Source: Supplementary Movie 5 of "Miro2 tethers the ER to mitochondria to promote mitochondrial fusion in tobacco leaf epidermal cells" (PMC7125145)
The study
The authors express versions of the Arabidopsis GTPase Miro2 (AtMiro2) in tobacco leaf epidermal cells and examine mitochondrial number, shape, movement and association with the ER.

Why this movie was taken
It is one of a set filmed the same way: mitochondrial marker alone, marker plus wild-type GFP-AtMiro2 (this movie), and marker plus two GTPase-domain mutants. A live leaf epidermal cell transiently coexpresses an mCherry mitochondrial inner membrane marker and N-terminally GFP-tagged wild-type AtMiro2; leaf samples were taken after 2 days of expression. There is one greyscale panel. The bright objects are probably mitochondria in the mCherry channel, which the authors used for tracking, but the caption does not say which channel is displayed. Spinning disc confocal, 5 frames per second, 100 frames, clock 0 to 19.8 s. Scale bar 2 µm; regions analysed in the study were 17.8 × 13.9 µm. No drug treatment is mentioned for this movie.

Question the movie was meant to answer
How do mitochondria look and move in a cell expressing wild-type GFP-AtMiro2?

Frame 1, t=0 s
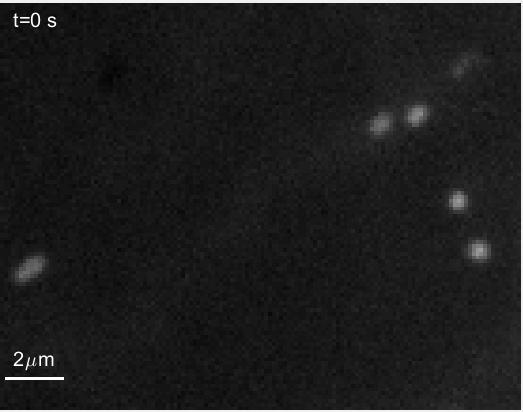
A tobacco leaf epidermal cell keeps its cytoplasm as a thin layer pressed against the wall by a large vacuole, and its mitochondria are mostly separate small bodies within that layer rather than a connected network. In plant cells generally, myosin XI motors and actin filaments drive their long runs and the streaming around them, while pauses probably reflect tethering to actin, the ER or other organelles. Miro proteins sit in the mitochondrial outer membrane, anchored by a C-terminal tail, with two GTPase domains and calcium-binding EF hands facing the cytosol. Animal Miro links mitochondria to microtubule motors through adaptors; how plant Miro2 influences movement or ER contact is less clear. Here extra wild-type GFP-AtMiro2 tests whether more of the protein changes mitochondrial number, shape or motion, with the marker-alone cell as the comparison.

At the start, the cell has five distinct mitochondria and a fainter object, probably one lying partly out of focus. Most are round to slightly oval, just under 1 µm across, and one is a short rod of about 1.3 µm. They are sparse and unevenly spread, with two pairs lying close together but separate. One frame cannot show whether they are moving, tethered, or recently divided, nor whether Miro2 caused this arrangement.

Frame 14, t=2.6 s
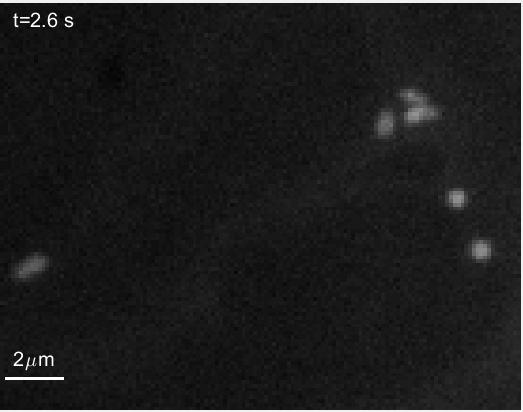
An elongated mitochondrion makes a short, fast run and then stops beside a nearly stationary one, so moving and anchored mitochondria coexist here despite the extra Miro2. The faint object at the start was this traveller, about 1.7 µm long by 0.4 s. It covers roughly 2 µm in the first 0.8 s, a speed compatible with myosin XI transport on actin, although streaming could also carry it.

Once it reaches the nearer member of the pair, its advance stops and it pivots over the resident. Its trailing end swings down to the resident's far side while its leading end swings the opposite way, turning the rod by some 60-70° by 2.6 s. It ends slightly bent, about 1.7 µm from tip to tip. Probably the rod is held near the crossing point while motor force or flow still acts on its free ends. The two overlap too closely to tell contact from fusion.

The resident is displaced only about 0.2 µm by the arrival. The pair's other mitochondrion turns more upright, while the remaining three barely shift, suggesting tethering or lack of active motors. Whether Miro2 contributes to the stop cannot be judged without the marker-alone cell.

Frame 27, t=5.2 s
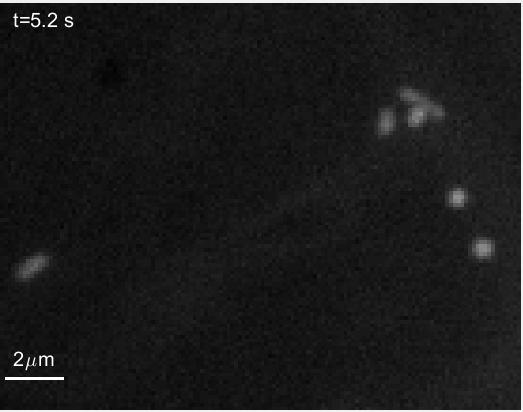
The traveller stays docked across its neighbour with its two ends nearly fixed, so its run has become a pause. Its slight bend opens soon after 2.6 s: the span between its tips grows from about 1.7 to 1.9 µm by roughly 3.6 s and then holds to 5.2 s, close to its length on arrival. Its trailing end, which lay beside the resident, draws a little clear of it. Probably the force that swung and bent the rod has faded and the membrane has sprung back, although a pull along actin on one end could also straighten it.

The resident now shows as a separate rounded body against the rod's side. This favours contact or overlap over a merger into one organelle, though a brief exchange of contents would be invisible with a single marker.

The other four mitochondria shift by only about 0.1 µm or less, as expected for tethered organelles jostled in the cytoplasm. The cell is now in a nearly motionless phase, but one pause cannot be credited to Miro2.

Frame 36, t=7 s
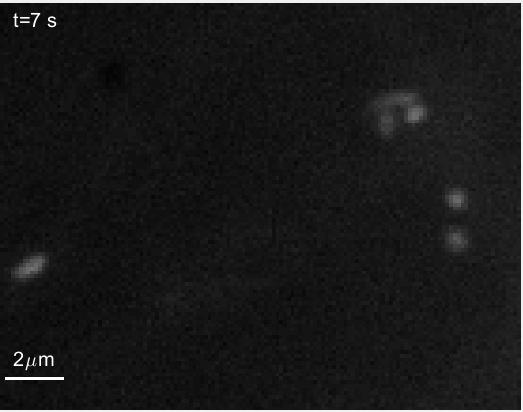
The docked traveller moves again, and a round mitochondrion that had been still begins to creep, so in this cell a pause is a reversible state rather than a permanent anchor. The rod stays beside the resident until about 6.4 s, then swings level and slides across its top toward the pair's other member, its leading end covering roughly 0.9 µm in 0.6 s. By 7 s it arches over both. The resident hardly shifts, so the traveller slides past without dragging it, which argues against a firm link or lasting fusion. Renewed myosin pull along actin probably drives this, though a burst of streaming could do the same.

The lower of the two round mitochondria travels about 1 µm over the interval, closing its gap to its neighbour from about 1.9 to 1.4 µm. From about 6.4 s both round mitochondria and the cluster dim together while the distant rod brightens slightly, so this is probably a shared shift or tilt of the cytoplasmic layer relative to the focus, not a dive by one organelle. The neighbour and the distant rod stay nearly still in the plane, so uniform drift of the cytoplasm is unlikely. Any tether I inferred for this round one was temporary or weak.

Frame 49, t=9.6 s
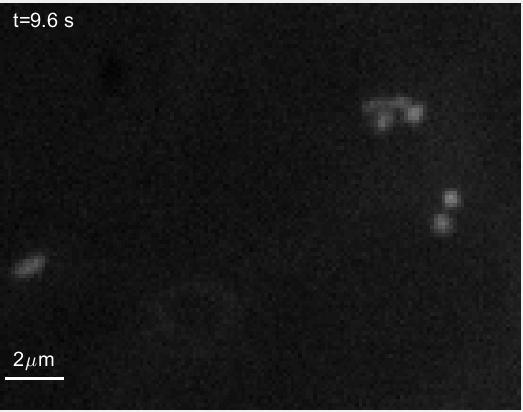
The traveller and the lower round mitochondrion both shuttle back and forth, so the renewed movement has not become a sustained run. The traveller first slides on: its leading end passes about 0.7 µm beyond the pair's other member, and its trailing end comes off the nearer resident, leaving a narrow gap there by 8.4 s. The trailing end then backs up, by about 0.2-0.3 µm, and meets that resident again by 9.4 s. The rod now lies across both residents, which shift by only about 0.2 µm or less.

The lower round mitochondrion closes its gap from about 1.4 to 1.1 µm by 7.8 s, springs back to 1.5 µm by 8.6 s, then approaches to 0.9 µm at roughly 0.6 µm/s, well below the opening run. The two remain separate bodies, with no sign of fusion. They and the cluster regain brightness together after about 9 s, as expected if the shared focus shift reverses.

Such reversals probably reflect intermittent myosin pulls against an elastic tether, or competing actin tracks. Local cytoplasmic flow remains possible, but the nearly still neighbours argue against uniform drift. None of this isolates Miro2's contribution.

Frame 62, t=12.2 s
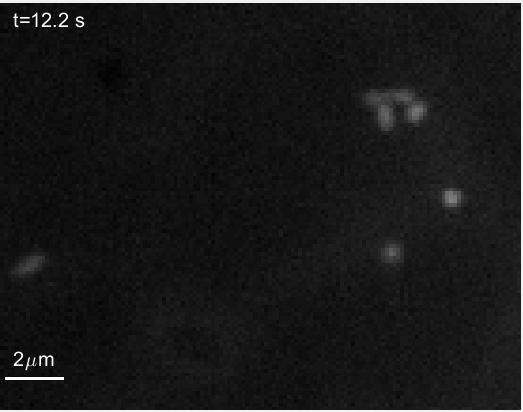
The lower round mitochondrion stops shuttling and makes a directed run away from its neighbour. It first closes the gap from about 0.9 to 0.7 µm by 10.4 s, then reverses and travels roughly 2 µm by 12.2 s. It speeds up from about 1 to nearly 2 µm/s around 11.6 s, then slows. This is below the opening run but compatible with myosin XI transport. Streaming could contribute, but the neighbour it nearly touched barely moves, so any flow must be very local.

The neighbour stays behind, still round, so the close approach did not end in lasting fusion or a firm link. If an elastic tether caused the earlier recoil, it has probably released or stretched. The runner dims while its neighbour does not, so this time it probably shifts in depth on its own.

In the cluster, the traveller remains arched over both residents. Its trailing end creeps about 0.2 µm farther back over the nearer one, and the part crossing the pair's other member lifts off it by about 0.3 µm. That other member shows again as the upright oval it was before the traveller crossed it, so it has probably been uncovered, with at most a slight turn.

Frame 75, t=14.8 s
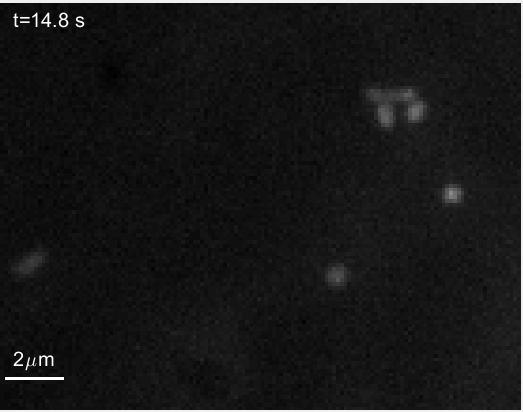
The lower round mitochondrion keeps moving away from its neighbour, but in uneven steps, as expected if its grip on a track or local resistance changes along the way. It goes at about 0.7-1 µm/s until 13 s, turns and covers roughly 1 µm in the next 0.6 s, then slows to about 0.5-0.7 µm/s. The gap reaches nearly 5 µm with no recoil, so any earlier elastic tether has probably let go. Bursts and turns fit myosin XI motors switching between actin filaments, though local streaming could also produce them.

In the cluster, the traveller flexes without leaving. Its middle bows outward by about 0.4 µm by 13-13.6 s, flattens by 14.4 s, then sags slightly, while its ends stay near the two residents, which hardly shift. Probably the ends are held while the middle is pulled or the rod is compressed lengthwise; flow could also bend it. Whether Miro2 helps hold them is unknown.

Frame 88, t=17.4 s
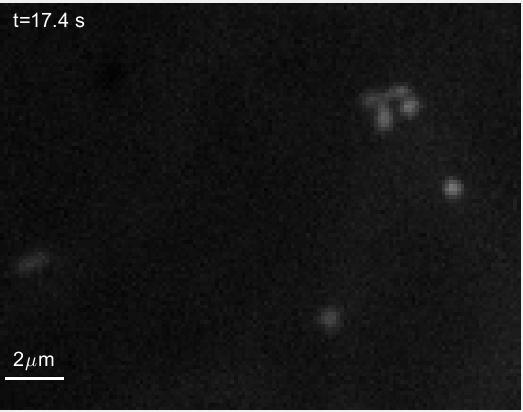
The runner keeps travelling away from its former neighbour, in a burst, a near-pause and a second burst, so its transport is intermittent even without a visible recoil. It veers and speeds up to about 1 µm/s by 15.6 s, slows to 0.3-0.5 µm/s between 16 and 17 s with a small sidestep, then resumes at about 1.2 µm/s. The gap widens from nearly 5 to about 6 µm. Brief motor detachment, a change of actin filament or local resistance could explain the slow phase; fluctuating flow remains possible.

In the cluster, the traveller tilts by roughly 15° as the nearer resident under its trailing end shifts about 0.25 µm, while the other resident neither moves nor turns appreciably. The traveller and nearer resident therefore move together and the other resident acts as the fixed side. This suggests some mechanical coupling between those two, through contact or a common actin or ER attachment. The runner's former neighbour, nearly 3 µm away, also shifts about 0.2 µm in a similar direction from about 16.2 s, so a local movement of the surrounding cytoplasm could carry them instead. The bodies remain distinguishable and give no clear evidence of fusion. Miro2's part in any coupling is untested here.

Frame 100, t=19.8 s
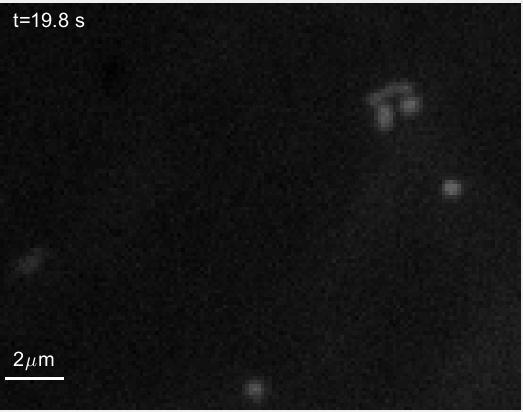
The runner completes its departure with the fastest burst of its journey and then almost halts, so one mitochondrion can switch between full-speed transport and near-rest within a second. It moves at about 1.3-1.7 µm/s until 18.6 s, veers and reaches roughly 3 µm/s by 19 s, then slows to about 0.5 µm/s at the end. The peak matches or exceeds the opening run. It is compatible with myosin XI, perhaps aided by streaming, and the turn before it could be a change of actin track. The former neighbour, now nearly 10 µm away, stays put.

The traveller bows into a tall arch over the two residents by 18.6 s, then flattens by 19 s while they barely move. This repeat of the earlier flexing supports a flexible rod restrained near its ends, though the restraint may slip slightly. The bodies remain distinguishable.

The cell thus keeps both fast and anchored mitochondria with extra Miro2; any shift in that balance requires the comparison cells.

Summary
In this leaf cell, thin cytoplasm holds small, separate mitochondria that switch between transport, restrained motion and near-rest. Six were followed. One elongated traveller ran about 2 µm in the first 0.8 s, stopped at a resident mitochondrion, pivoted over it by some 60-70° by 2.6 s, then lay docked until about 6.4 s. It slid on across a second resident, came briefly off the first at about 8.4 s, backed up to meet it again, and stayed arched over both, flexing until 19.8 s. A round mitochondrion began creeping between 5.2 and 7 s, shuttled near its neighbour, reversed at about 10.4 s and left in uneven bursts. It peaked near 3 µm/s at about 19 s, almost halted, and ended nearly 10 µm from that neighbour. The other four stayed within about half a micrometre of their places.

Myosin XI and actin probably power the runs, but whether motors pull these mitochondria directly or streaming carries them is open: in Nicotiana benthamiana, mitochondria and an inert flow tracer share similar mean velocities of 0.6-1.5 µm/s (PMC4591342). Tethers to actin or ER could explain the pauses. Neither the actin nor the ER is visible here.

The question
The movie answers the descriptive question partly. With wild-type GFP-AtMiro2, mitochondria in this region are sparse, discrete, round to oval bodies or short rods up to about 1.8 µm long (0 and 5.2 s). Two of six make clear runs and four remain nearly still, so the extra protein does not abolish fast transport or mobilise every mitochondrion. The 9.6, 14.8 and 19.8 s frames show the runner leaving while its neighbour stays and the cluster persists.

It does not show whether Miro2 changes number, shape or speed. The companion marker-alone clip holds more mitochondria in a field of the same kind, about 9 to 17 resolved bodies, with occasional rods near 4 µm; one mutant clip (KKVV) is about as sparse as this one. One field per condition cannot separate the protein's effect from variation between cells. That needs many cells per condition and confirmation that this cell expresses GFP-AtMiro2. Earlier mutant work points to plant Miro acting mainly on mitochondrial shape rather than actin-dependent transport (PMC4100572).

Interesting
1. The traveller bends repeatedly while its ends stay near two residents (9.6-19.8 s), and tilts as the nearer resident shifts about 0.25 µm (16-17.4 s). It could be a flexible organelle held near its ends and pulled or pushed between them. I am fairly sure of the flexing, less so of the restraint, because the runner's former neighbour shifts a similar way at that time. Imaging actin and ER together with mitochondria, then depolymerising actin with latrunculin B, would test this.

2. The three clustered mitochondria stay distinguishable through some 19 s of close association. Contact without lasting fusion is likely, but brief matrix exchange would go unseen. A photoconvertible matrix protein, switched in one mitochondrion, would reveal transfer.

3. The round mitochondrion recoils at about 8 s and later escapes, while its neighbour, about 0.7-1.5 µm away, barely moves. An elastic tether that lets go could explain this, as could competing tracks or very local flow; I hold the tether idea with low confidence. Fast imaging with an ER marker, an actin marker and a passive tracer for flow, with and without myosin XI inhibition, could separate these.

